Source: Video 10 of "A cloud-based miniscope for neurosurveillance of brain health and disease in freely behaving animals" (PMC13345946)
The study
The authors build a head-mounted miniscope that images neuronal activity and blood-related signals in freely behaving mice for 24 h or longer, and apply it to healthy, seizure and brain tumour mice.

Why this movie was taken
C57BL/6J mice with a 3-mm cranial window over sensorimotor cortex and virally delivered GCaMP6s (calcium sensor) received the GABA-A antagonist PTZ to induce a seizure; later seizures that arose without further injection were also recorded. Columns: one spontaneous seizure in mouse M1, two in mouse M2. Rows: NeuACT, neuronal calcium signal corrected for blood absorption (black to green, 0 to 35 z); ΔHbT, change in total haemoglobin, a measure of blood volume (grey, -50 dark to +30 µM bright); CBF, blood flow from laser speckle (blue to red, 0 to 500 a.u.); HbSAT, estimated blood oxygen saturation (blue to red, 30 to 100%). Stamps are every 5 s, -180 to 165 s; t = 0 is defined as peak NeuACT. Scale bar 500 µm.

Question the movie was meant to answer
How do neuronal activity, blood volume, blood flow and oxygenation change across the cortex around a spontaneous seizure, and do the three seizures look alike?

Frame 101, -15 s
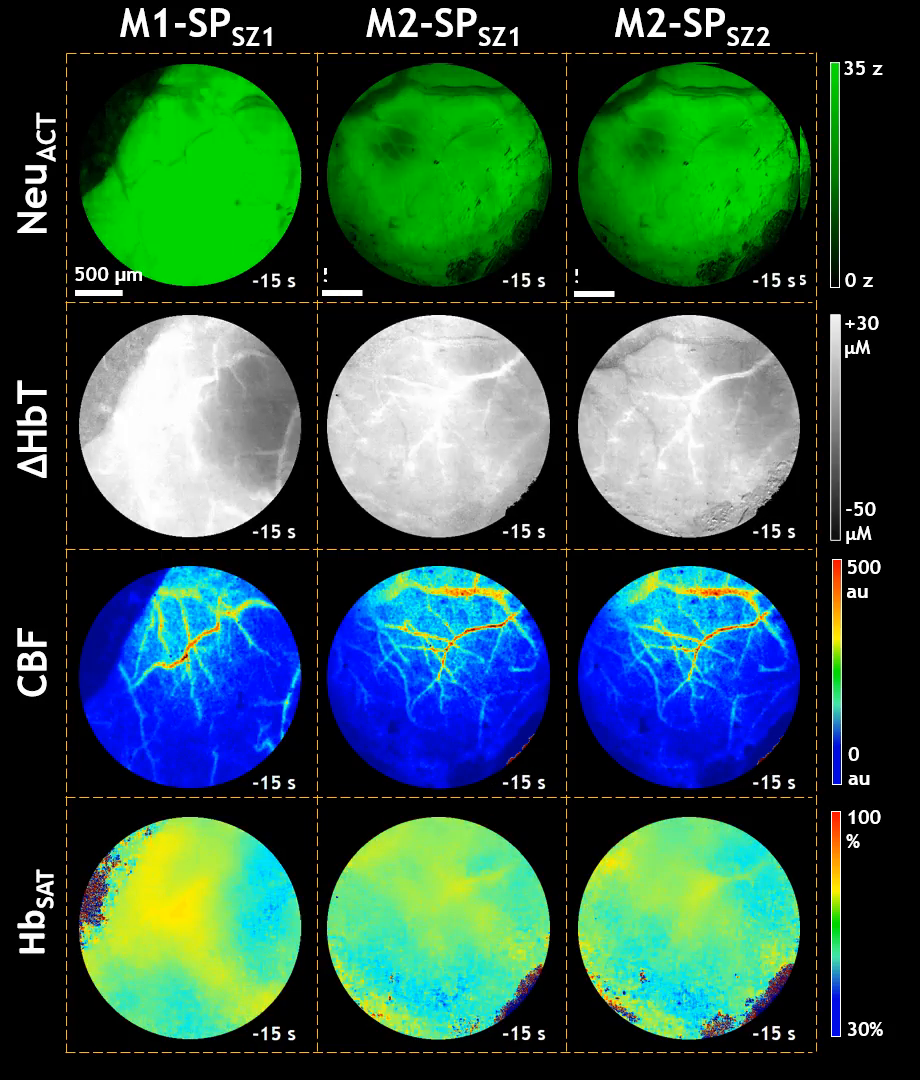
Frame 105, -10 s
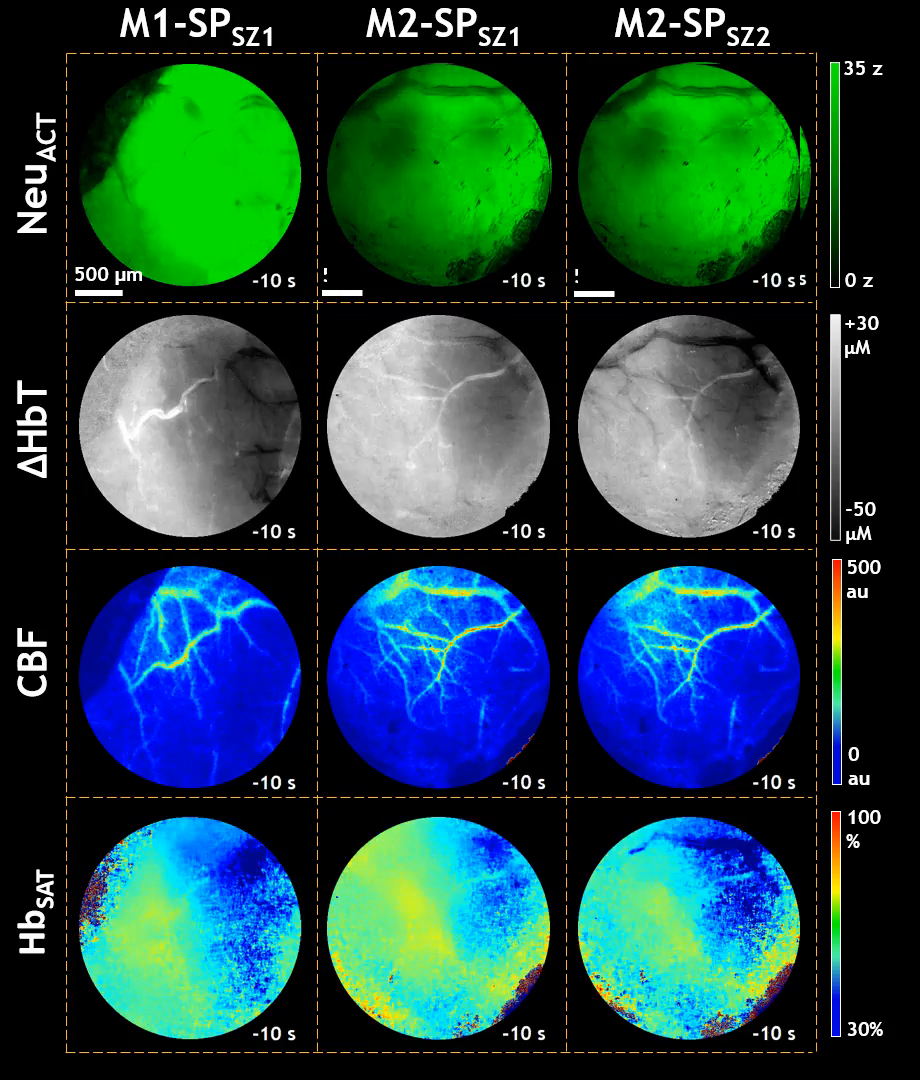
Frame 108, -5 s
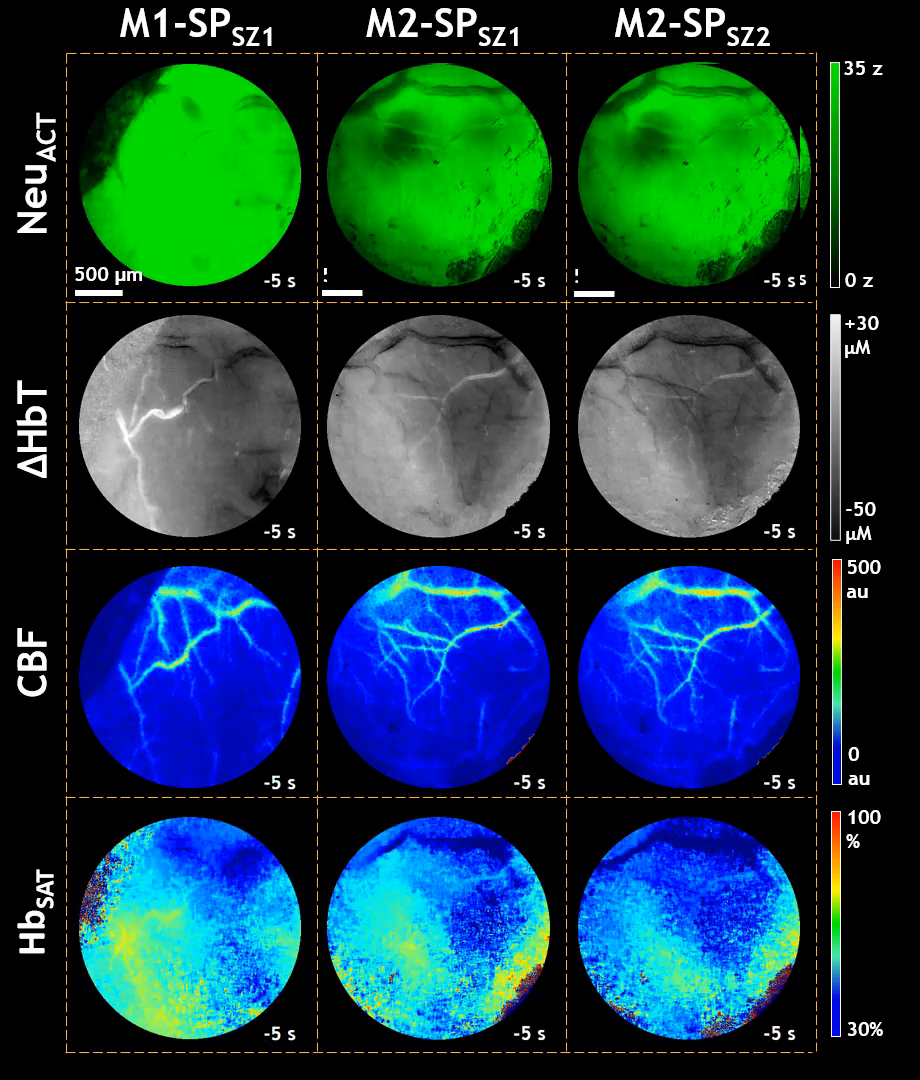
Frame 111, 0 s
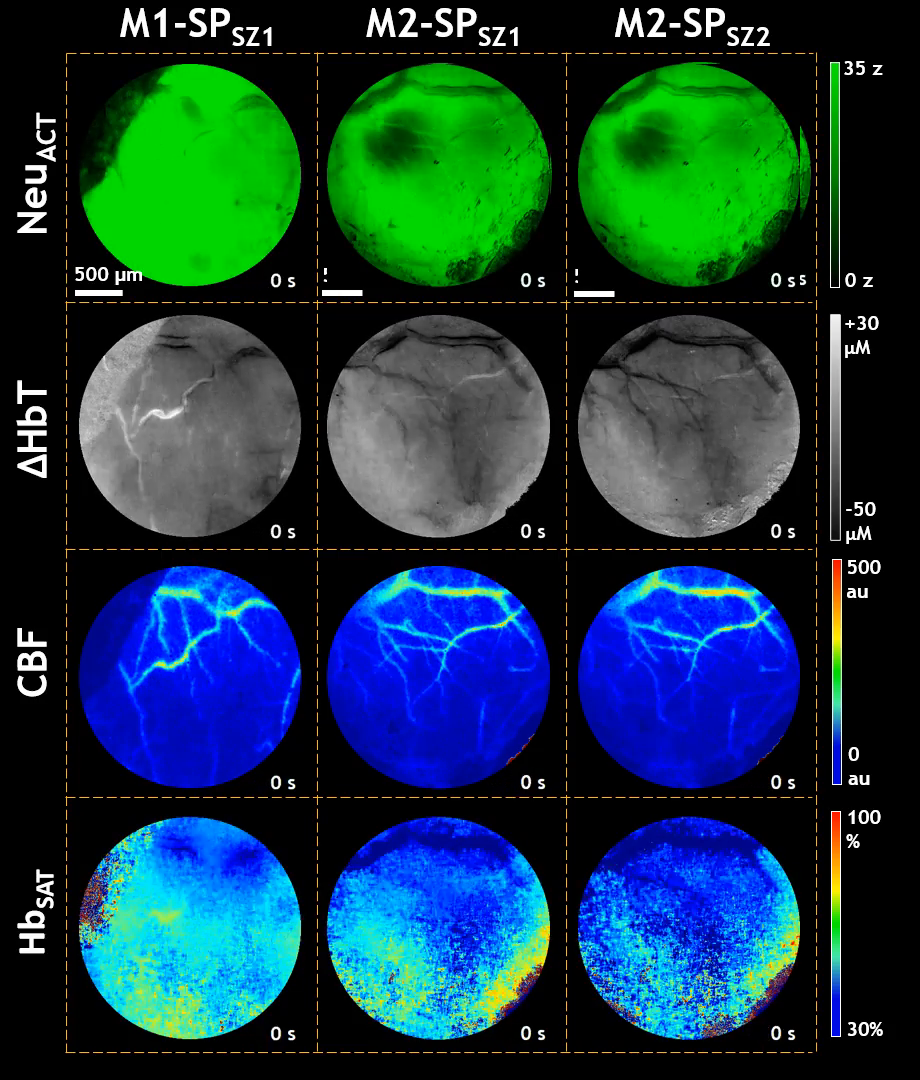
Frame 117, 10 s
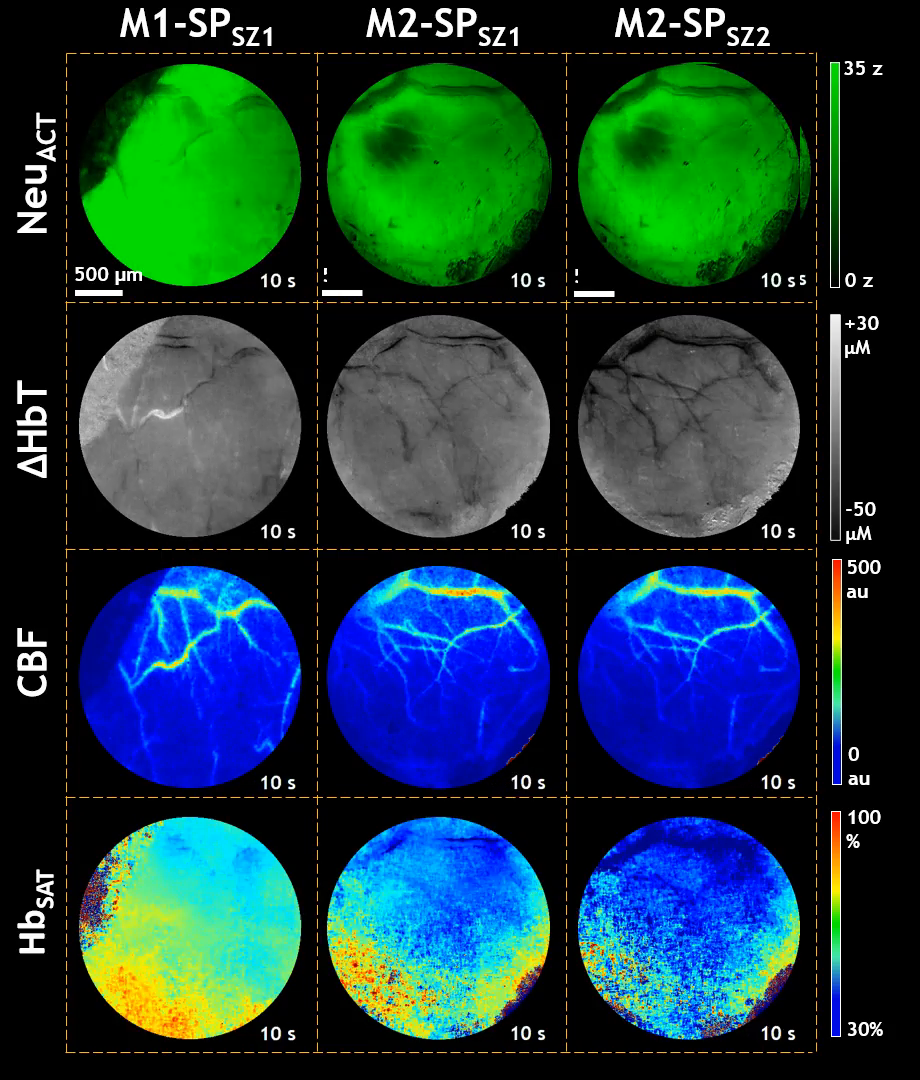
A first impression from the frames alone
A sweep of blood loss is followed about half a minute later by neuronal quieting along the same path. Seen: depletion starts at one side at -15 s and crosses each window by about 0 s. NeuACT then fades in the same order from about 10 to 35 s, and M1's refilling also begins on that side. Established: spreading depolarization travels at millimetres per minute, can constrict vessels and can silence cortex. Inference: a wave started during the seizure may help end it. The apparent speed, roughly 8-11 mm/min, lies near or above the usual upper end, so a vascular or seizure-termination wave remains possible.

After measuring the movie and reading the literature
Blood-loss wave crosses cortex in every seizure
In seven of seven imaged seizures (four mice) a front of blood loss crossed the cortex at about 7-11 mm per minute, and in three of seven a second surge of nerve-cell calcium clearly accompanied or followed it, which fits a spreading depolarization but does not show that the wave ended the seizure.

What cannot be tested comes first. There is no EEG, DC potential or potassium signal, and sampling is every 5 s, so neither depolarization nor a role in ending the seizure is shown.

What is seen is robust. In seven of seven seizures in four mice, the cortex lights up in calcium, fills with blood, and is then crossed by a front of blood loss moving leftward in the image. In this movie the three fronts run at 8.8-11 mm/min by plane fit, explaining about 90% of the variance. The four PTZ seizures of Video 9 give 6.8-10.2 mm/min, or 7.0-8.2 by a centroid method. No pre-seizure stretch contains a comparable step.

The first reader's second claim needs narrowing. Calcium does fade with a leftward heading in seven of seven, and here a median 33-36 s after the blood loss. But local delays spread over 27-50 s, r is about 0.6, and in M2 the fade takes another heading and ends in a stubborn patch. In three of four PTZ seizures the match is weaker still.

A further event was missed. In three of seven seizures (both in M2, and M4's PTZ seizure) far-side calcium drops by a third to a half before the front arrives, and then rises again. M1's spontaneous seizure does this in a small part of the window; the other three show no clear case. In M2 the rise coincides with the blood loss within the sampling limit (r 0.83 and 0.72); in M4 it lags by about 3 s. Residual haemoglobin absorption has the wrong sign for the dip, though it may contribute in M1 and M4.

I infer a spreading depolarization, about 0.8 likely. The later fade would then be mainly the tail of that wave, not separate evidence that it stopped the seizure. Far-side calcium waning before the front, in three of seven, leaves the order of cause open. The speed is near or above the usual upper end, which counts somewhat against this reading.

The paper pictures the front in Fig. 4 and Extended Data Figs 7 and 8, describes vasoconstriction and hypoperfusion, and plots only averages. Word searches found no mention of propagation or depolarization. The nearest paper opened shows by electrodes that PTZ seizures trigger cortical spreading depolarization in freely behaving rats; another shows a slower terminal calcium wave after PTZ in an awake mouse. Left as new is the joint calcium and blood view in unrestrained mice, including three seizures without re-dosing: a new case of a known kind.

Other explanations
1) Constriction wave without depolarization: 0.10. For: postictal constriction is established (PMC7566700); 4 of 7 seizures have no clear second calcium rise; in M4 calcium lags the blood loss. Against: the calcium rise matches the front in both M2 seizures (r 0.83, 0.72). Untested without DC or potassium.
2) Seizure-termination or ictal recruitment wave: 0.06. For: calcium fades in order in 7 of 7. Against: ictal calcium rises across the window within one or two samples; a PTZ ictal wave measured elsewhere moved at 421 um/s, against about 115-185 um/s here.
3) Haemoglobin crosstalk as the whole cause of the NeuACT pattern: 0.03 (a contribution in M1 and M4 is not excluded). Against: wrong sign at the dip, unequal slopes in M2. It cannot make the blood-loss front itself.
4) Motion, focus, drift or display: 0.01. Against: vessels stay in place; four mice; step well above pre-seizure maximum in every recording. M2-SZ1 and SZ2 look alike (r about 0.98 near the peak) but differ in values and timing, so they are not the same recording.

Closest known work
Nearest: PMC13607438 (opened). PTZ seizures in freely behaving rats triggered cortical SD in 8 of 8, 21-28 s after onset, by DC recording; occipital before frontal; multifocal initiation inferred; brief seizures ended with SD, long ones outlasted it. Same: drug, unrestrained animals, single cortical event within tens of seconds. Differs: rats, electrodes, no images, no blood or calcium.
PMC10809036 (opened): PTZ in an awake head-fixed mouse, two-photon calcium plus EEG; terminal spreading wave at 68 um/s (about 4 mm/min), purported SD, often after seizure end. Same: a second, slower calcium wave. Differs: microscopic field, no blood signals, slower.
PMC8044138 (opened in part): focal seizures culminate in SD that suppresses them; blood-volume imaging tracks SD. Differs: focal, isoflurane used, electrodes and causal tests.
PMC7566700 (opened in part): sustained postictal arteriole constriction in awake mice; no travelling front in the passages read.
PMC10445687, PMC13360997 (abstracts only): seizure-SD complexes and their interactions.
Left as new: only the mesoscopic view of calcium and blood together in unrestrained mice, including 3 later seizures without re-dosing. A recalled report of SD after electroconvulsive stimulation in mice was not found by search; if it shows the same pair of signals, little is left.

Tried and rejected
Second calcium rise as a general feature: rejected, clear in only 3 of 7. Tight 'same path, half a minute' delay: weakened, r about 0.6 here and 0.2-0.4 in three of four PTZ seizures. Crosstalk as sole cause: rejected for M2; a contribution in M1 and M4 not excluded. Duplicate M2 recordings: rejected. The M1-PTZ half-crossing fit gave R2 0.26 because large vessels crossed early; the centroid method gave 0.95. M4-PTZ: the HbT plane in second-rise pixels fits poorly (26 mm/min, R2 0.26), against 5.8 for calcium, so speeds cannot be matched there. M2-PTZ: the dip detector marks 21% of the window, but shallow (median 11) and disordered (r 0.21). Dashboard as quiet-period control: time base too coarse. Display colours, not raw data, were measured; colour-bar top (about 177) lies below the panel maximum (213), so no z values are claimed. Anatomical direction is not given because the image orientation was not established.

